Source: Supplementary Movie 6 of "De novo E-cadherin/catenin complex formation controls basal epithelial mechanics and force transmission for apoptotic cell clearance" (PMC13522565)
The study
The authors film live zebrafish embryos at blastula to gastrula stages to ask how the outer surface epithelium takes up apoptotic cells, and what the adhesion receptor E-cadherin does in it. Death is induced in a subpopulation of embryonic cells by mosaic expression of the pro-apoptotic protein Bax.

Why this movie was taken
It compares a control embryo (left) with one injected at the 1-cell stage with an E-cadherin morpholino, which lowers E-cadherin (right). Top: surface epithelium; bottom: embryo interior. Cyan is Lifeact-GFP (F-actin); red is Lyn-tdTomato, a membrane marker co-expressed with Bax, so it marks the Bax+ cells and material derived from them. Confocal imaging; the printed clock (h:min:s) runs from 0 to 01:56:54. The frame interval is not stated for this movie (60 to 120 s in the methods). Scale bar 50 µm.

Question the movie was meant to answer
Does lowering E-cadherin change what happens to the red Bax+ cells over time, in the epithelium and in the interior?

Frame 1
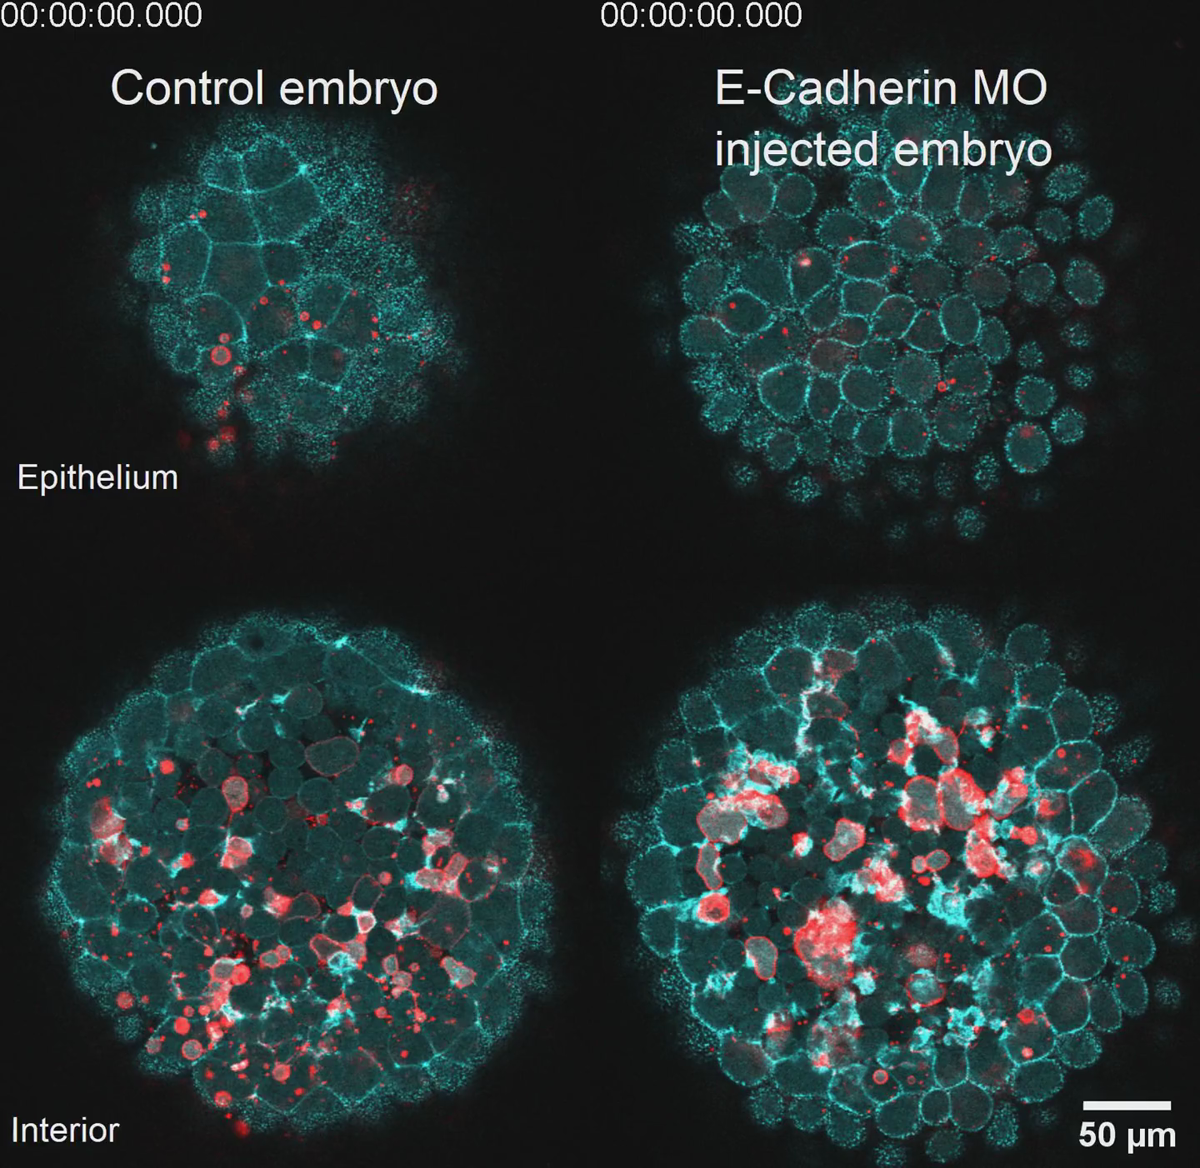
At blastula to gastrula stages the zebrafish embryo has an outer epithelium of flat, tightly joined cells covering loosely packed deep cells. Professional phagocytes do not exist yet, and earlier work shows that these surface cells do the clearing, using actin-driven phagocytic cups to engulf apoptotic deep cells. Bax permeabilises mitochondria and triggers caspases, so Bax+ cells should round up, fragment and expose "eat-me" signals such as phosphatidylserine. E-cadherin holds both layers together, so lowering it could disturb uptake directly, or indirectly through tissue architecture.

The two embryos already differ. Control surface cells are broad and polygonal, sharing straight, F-actin-lined junctions, and several overlie or contain small round Lyn+ bodies. Knockdown surface cells bulge as separate domes, with gaps between the outermost ones, as expected of weakened adhesion; a few hold small Lyn+ particles, so uptake is probably not abolished. Inside the control, Lyn+ material is mostly scattered small bodies and shrunken cells, some within the peripheral cells. Inside the knockdown, it includes larger cells and clumps meshed with intense F-actin, perhaps blebbing or uncleared dying cells. Bax acted before this clock began, and one optical plane cannot separate slower clearance from a heavier or differently timed dose of death.

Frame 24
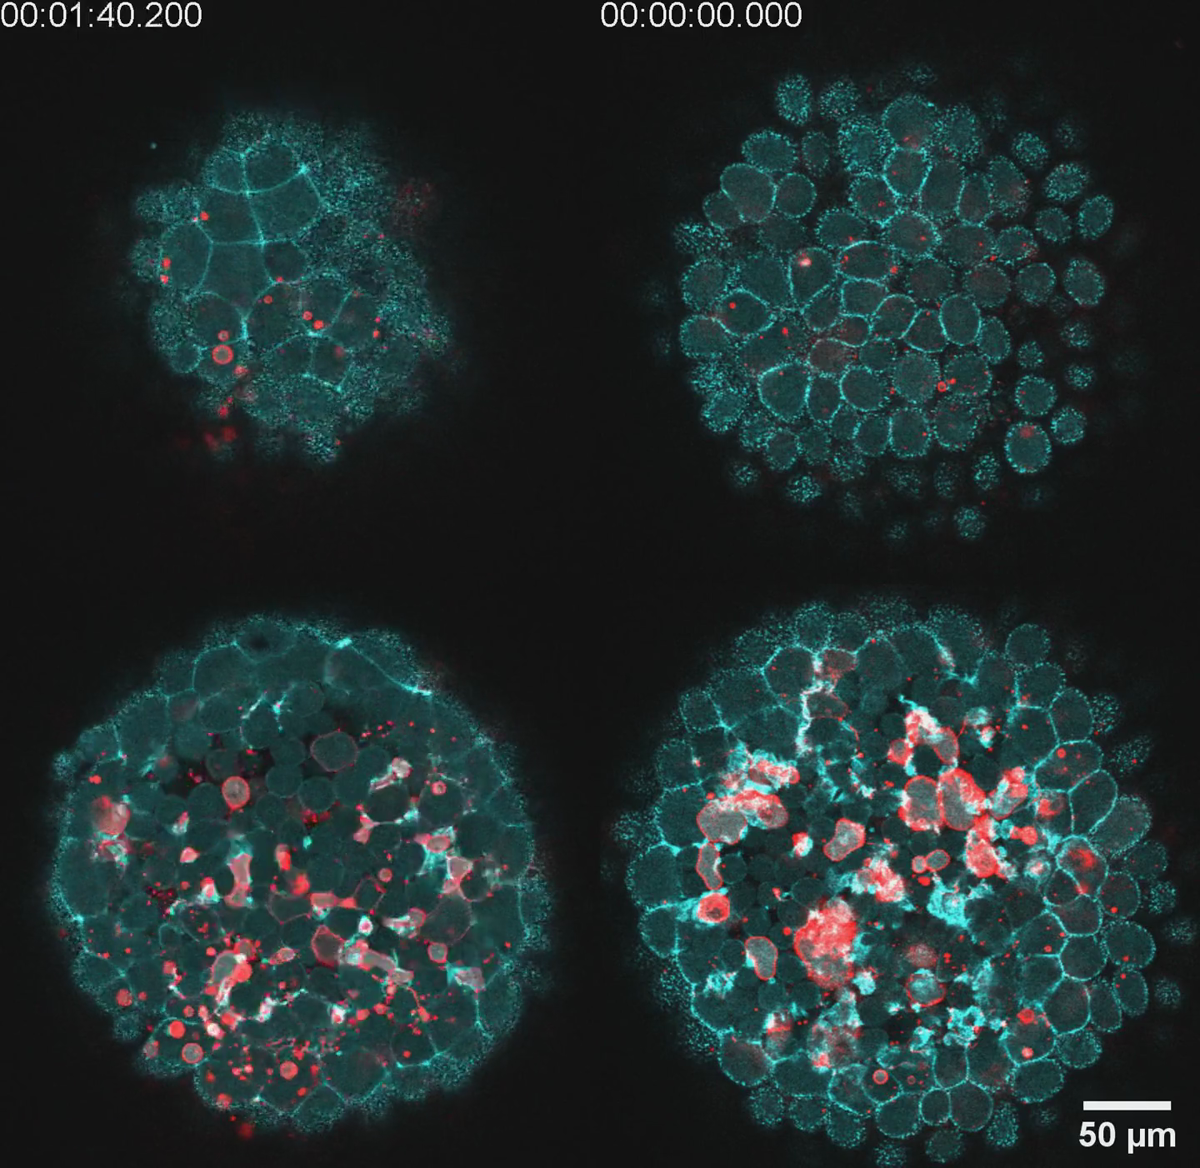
In the control, the two layers behave differently over 100 seconds. The surface epithelium holds its straight F-actin junctions, and the Lyn+ bodies over or within its cells, including the largest ring-shaped one, barely move. Several bodies in peripheral cells deeper down also stay put, consistent with cargo already held in phagosomes, though this does not prove internalisation.

The deep material is much more mobile. A teardrop-shaped Lyn+ cell rounds up as its thin link to an F-actin-rich neighbour disappears, and that neighbour's place is taken by an elongated profile. Other Lyn+ profiles change shape or leave the plane, so their loss is not evidence of uptake. Actomyosin contraction in dying cells probably contributes. Earlier work also describes epithelial protrusions that push apoptotic bodies around, but the source of the F-actin here is unclear.

The knockdown is still at time zero, so its unchanged clumps say nothing yet about its dynamics.

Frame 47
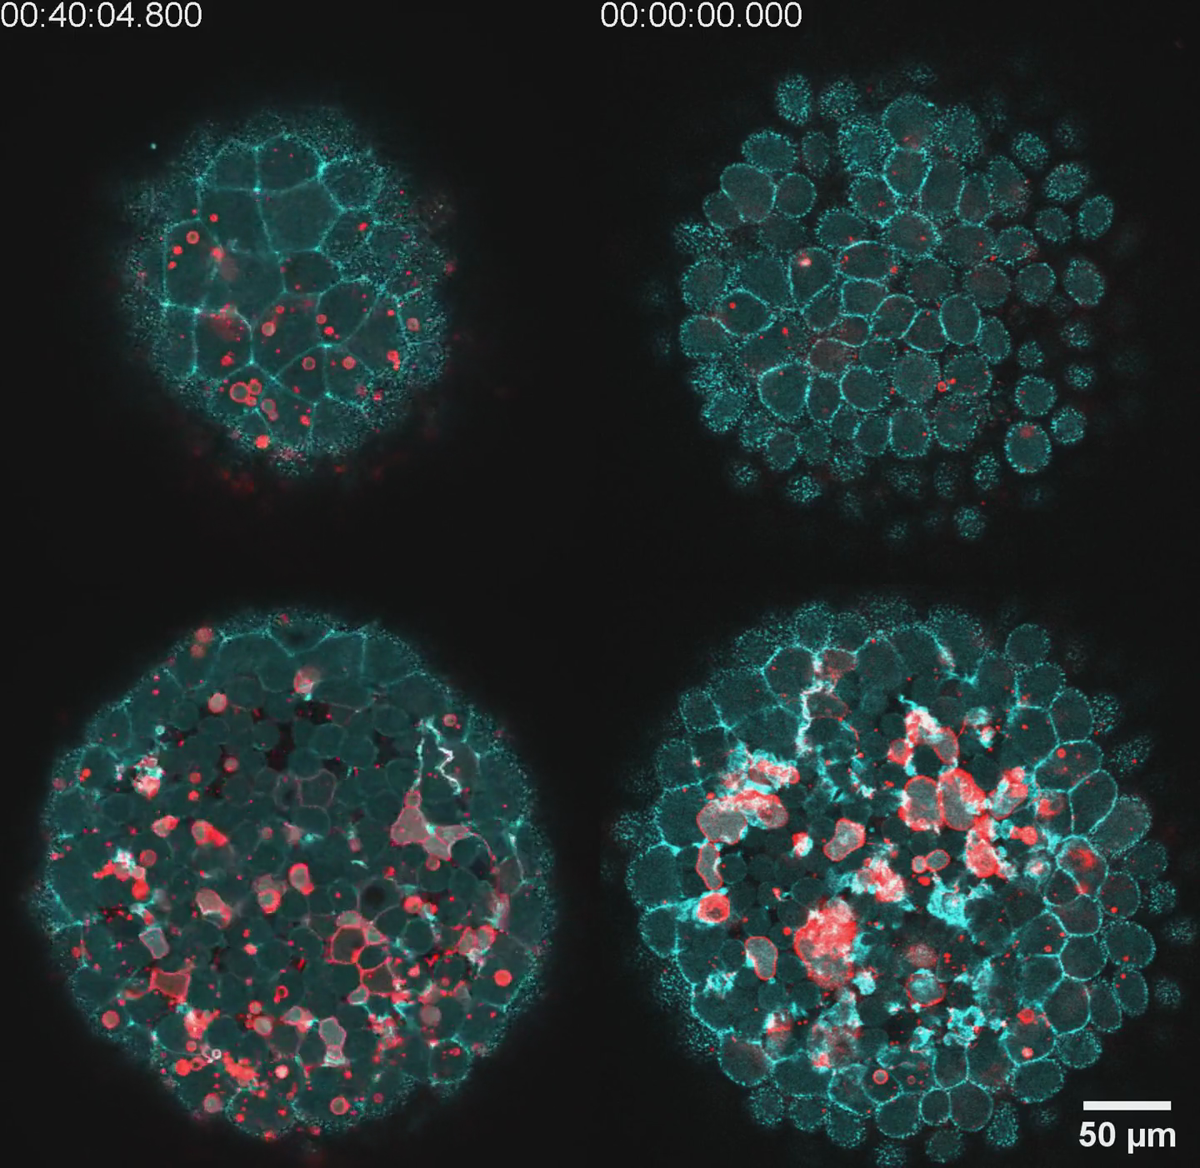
The control surface epithelium is accumulating apoptotic cargo. Over about 38 minutes the discrete Lyn+ bodies within the outlines of its polygonal cells roughly double, many of them ring-shaped, and in the deeper plane the Lyn+ share of the outermost 20 µm rises from about 2% to 5%. Ring profiles fit membrane-bound apoptotic bodies held in phagosomes, and the largest ring stays in one surface cell throughout. Slightly more of the surface is in focus, which is too small a change to explain the rise, but no cup closure is resolved. The F-actin junctions remain continuous, so the cells carry this load without breaking the barrier.

The interior is not emptied: Lyn+ material spreads outward while its centre thins only slightly, so new death or cell movement probably keeps supplying it. Some Lyn+ cells are large and angular, fitted against neighbours, so they may not yet be dying. From about 35 minutes a wavy F-actin-rich strand loops along the inner face of a peripheral cell and ends on a small Lyn+ body attached to a group of touching Lyn+ cells. It could be an epithelial arm, but the strand itself carries Lyn, so a Bax+ cell protrusion is equally possible.

The knockdown clock is still at zero, so no comparison of rates is possible.

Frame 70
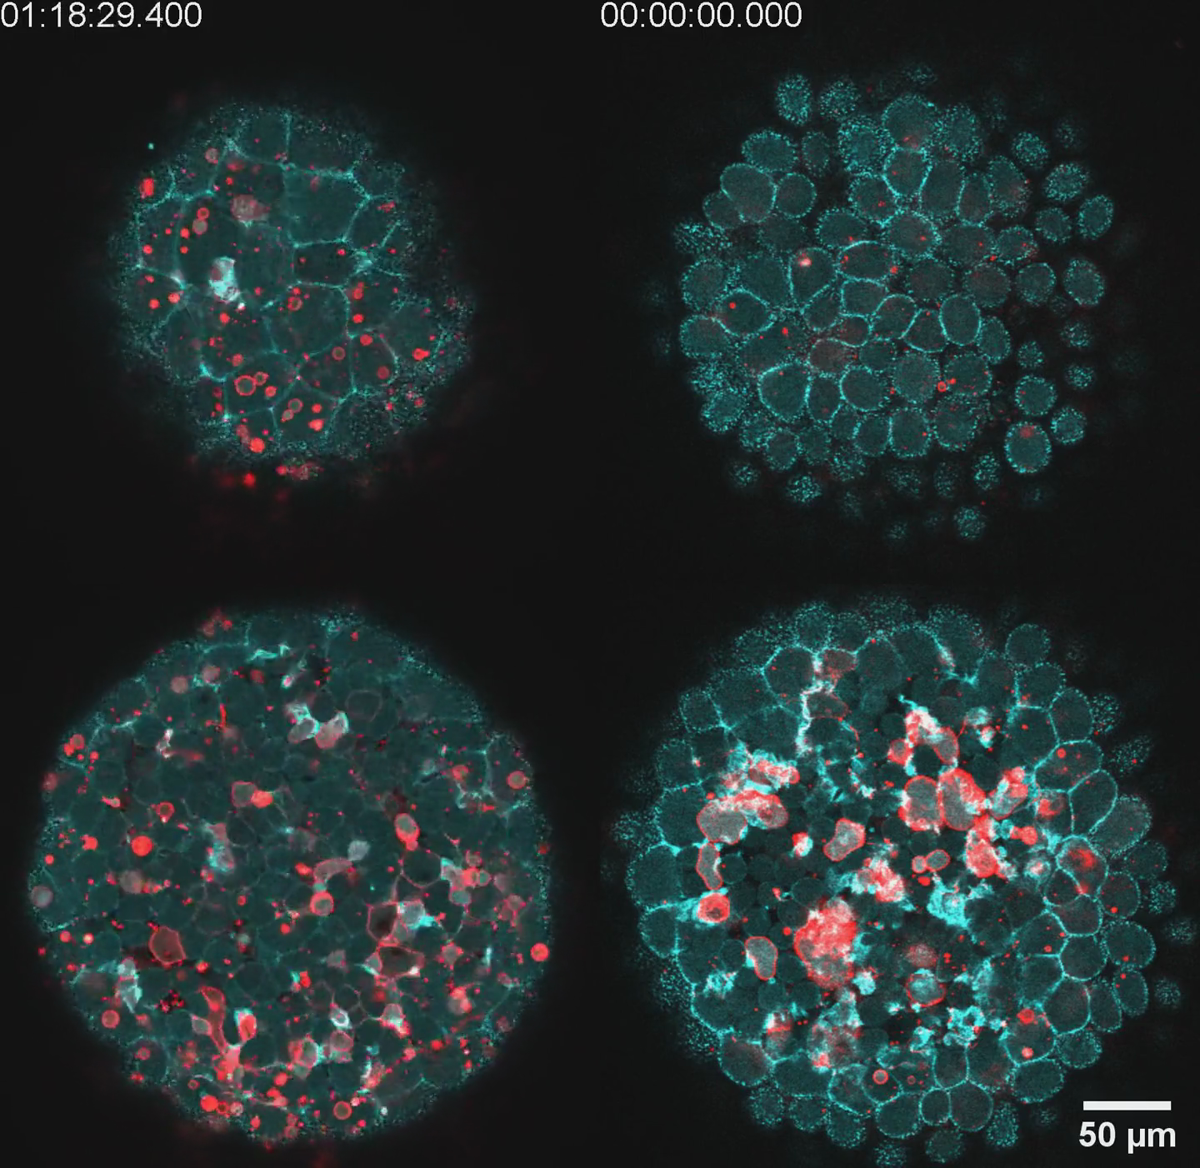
The control embryo seems to take up apoptotic bodies faster than it digests them. Discrete surface bodies keep increasing, the largest ring stays in the same surface cell at nearly constant size, and large round bodies in peripheral cells of the deeper plane stay recognisable throughout these 38 minutes. That fits slow phagosomal breakdown, although replacement by new cargo could hide digestion elsewhere. The F-actin junctions remain continuous. Late on, an F-actin-rich Lyn+ profile elongates and then becomes compact in the surface plane, perhaps a deep cell pressed against the epithelium.

The interior is remodelling quickly, and its Lyn+ load turns a corner. Total Lyn+ area peaks at about 1:08 and then starts to fall, while the central part thins throughout and the outer rim gains, as expected if cargo moves toward the epithelium. The earlier wavy strand breaks up within seven minutes. The touching Lyn+ cells at its end separate into two, acquire F-actin rims and are then displaced; they were already distinct cells, so this is not a division. Around one hour, F-actin-rich, mostly Lyn-negative strands briefly project inward near the periphery, better candidates for epithelial arms, though their bases are not traced. Dark intercellular gaps have largely filled as deep cells pack together. The knockdown clock remains at zero, so rates still cannot be compared.

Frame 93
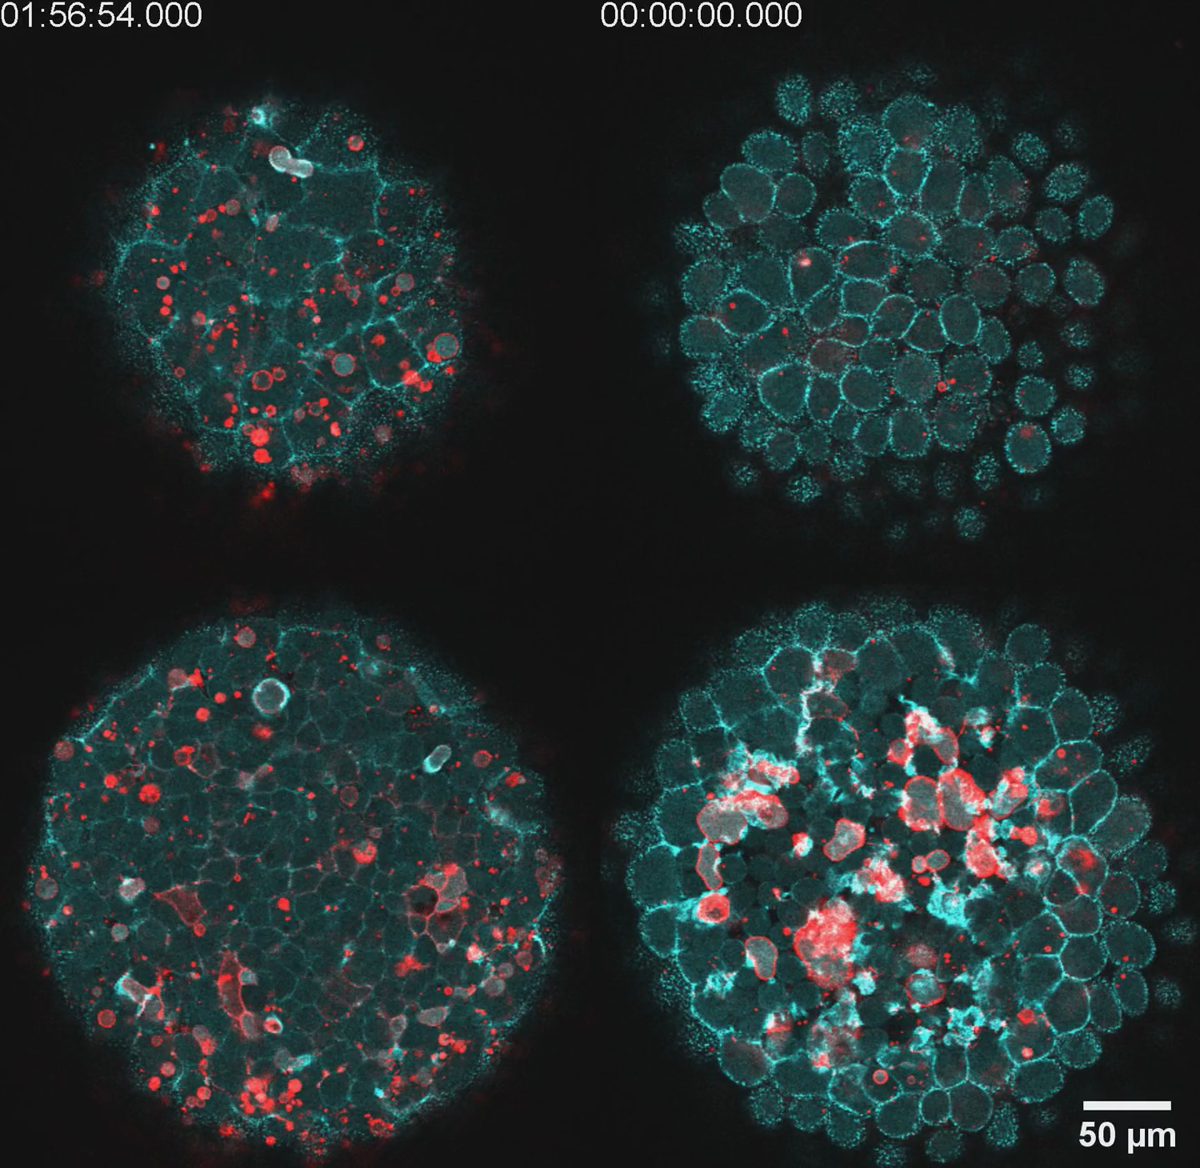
The control interior continues to lose Lyn+ material centrally while its surface gains it, the pattern expected if the epithelium clears the deep layer. Over the last 38 minutes the Lyn+ share of the deepest region falls by about a third, and Lyn-negative deep cells close into a finely outlined sheet. Remaining bodies lie mostly toward the periphery, although debris squeezed outward by compacting cells, or a drifting focal plane, would look similar.

Surface cells take on unusually large cargo. Round Lyn-rimmed bodies about 10 to 15 µm wide, as large as whole deep cells, appear within cell outlines at about 1:28, 1:33 and 1:48. The last arrives with a bright patch of F-actin on one side, gone one frame later, as might follow the closing of a cup; arrival from below focus is the alternative. All three then stay put. Digestion looks slow: the oldest large surface ring is still whole in its cell, and a round body about 11 µm wide in a peripheral cell of the deeper plane is unchanged. Many small Lyn+ particles also accumulate, perhaps phagosome fragments.

Near the periphery, angular Lyn+ cells with F-actin flares give way to a smooth, F-actin-rimmed sphere; apoptotic rounding is likely, but mitosis or an engulfing actin coat remains possible. Two Lyn+ cells stay angular and embedded, probably with low or late Bax action.

The knockdown has still not advanced, so rates cannot be compared.

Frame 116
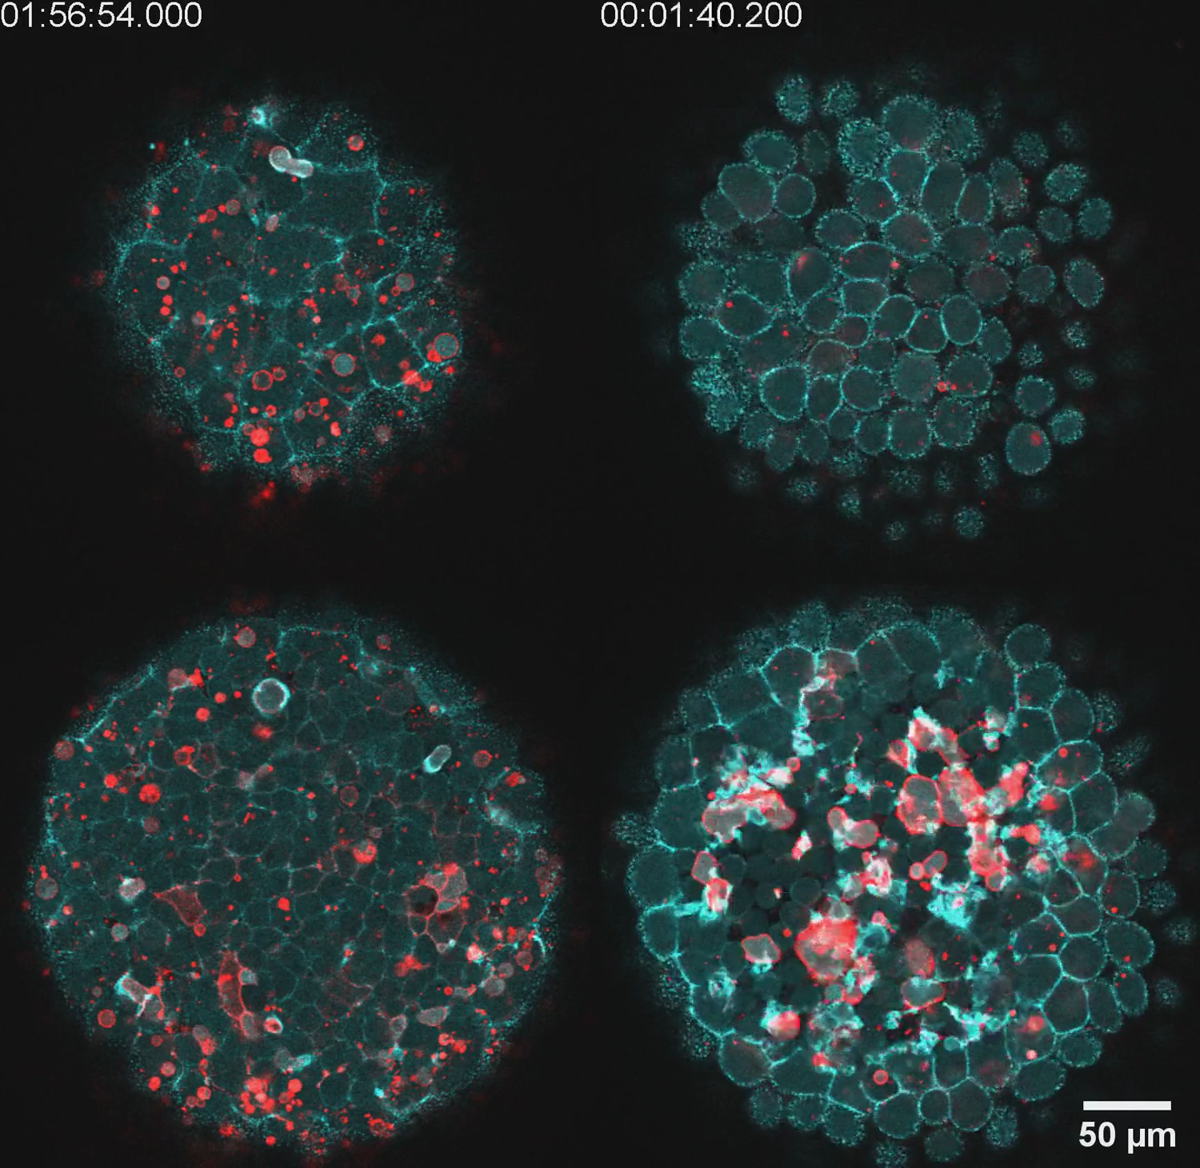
With E-cadherin lowered, the Bax+ cells are still mechanically active. Within 100 seconds the F-actin-rich Lyn+ clumps in the interior reshape strongly: the largest changes from a frilled, many-lobed mass to a more compact one with smoother lobes, and a nearby oval cell becomes irregular. The long F-actin strand near the edge also changes its outline. This supports the blebbing suggested at the start, probably driven by actomyosin contraction, although cells moving through the plane and protrusions from neighbours could add to it. Control deep material was also mobile in its first 100 seconds, so reduced adhesion has not frozen the interior.

The knockdown surface cells mostly keep their domed shapes and neighbours. Their few Lyn+ particles largely persist; one bright body becomes a faint patch while another brightens, more likely movement through focus than digestion or uptake. Peripheral cells around the clumps hold a few Lyn+ bodies, but no engulfment is resolved, so impaired clearance cannot yet be judged.

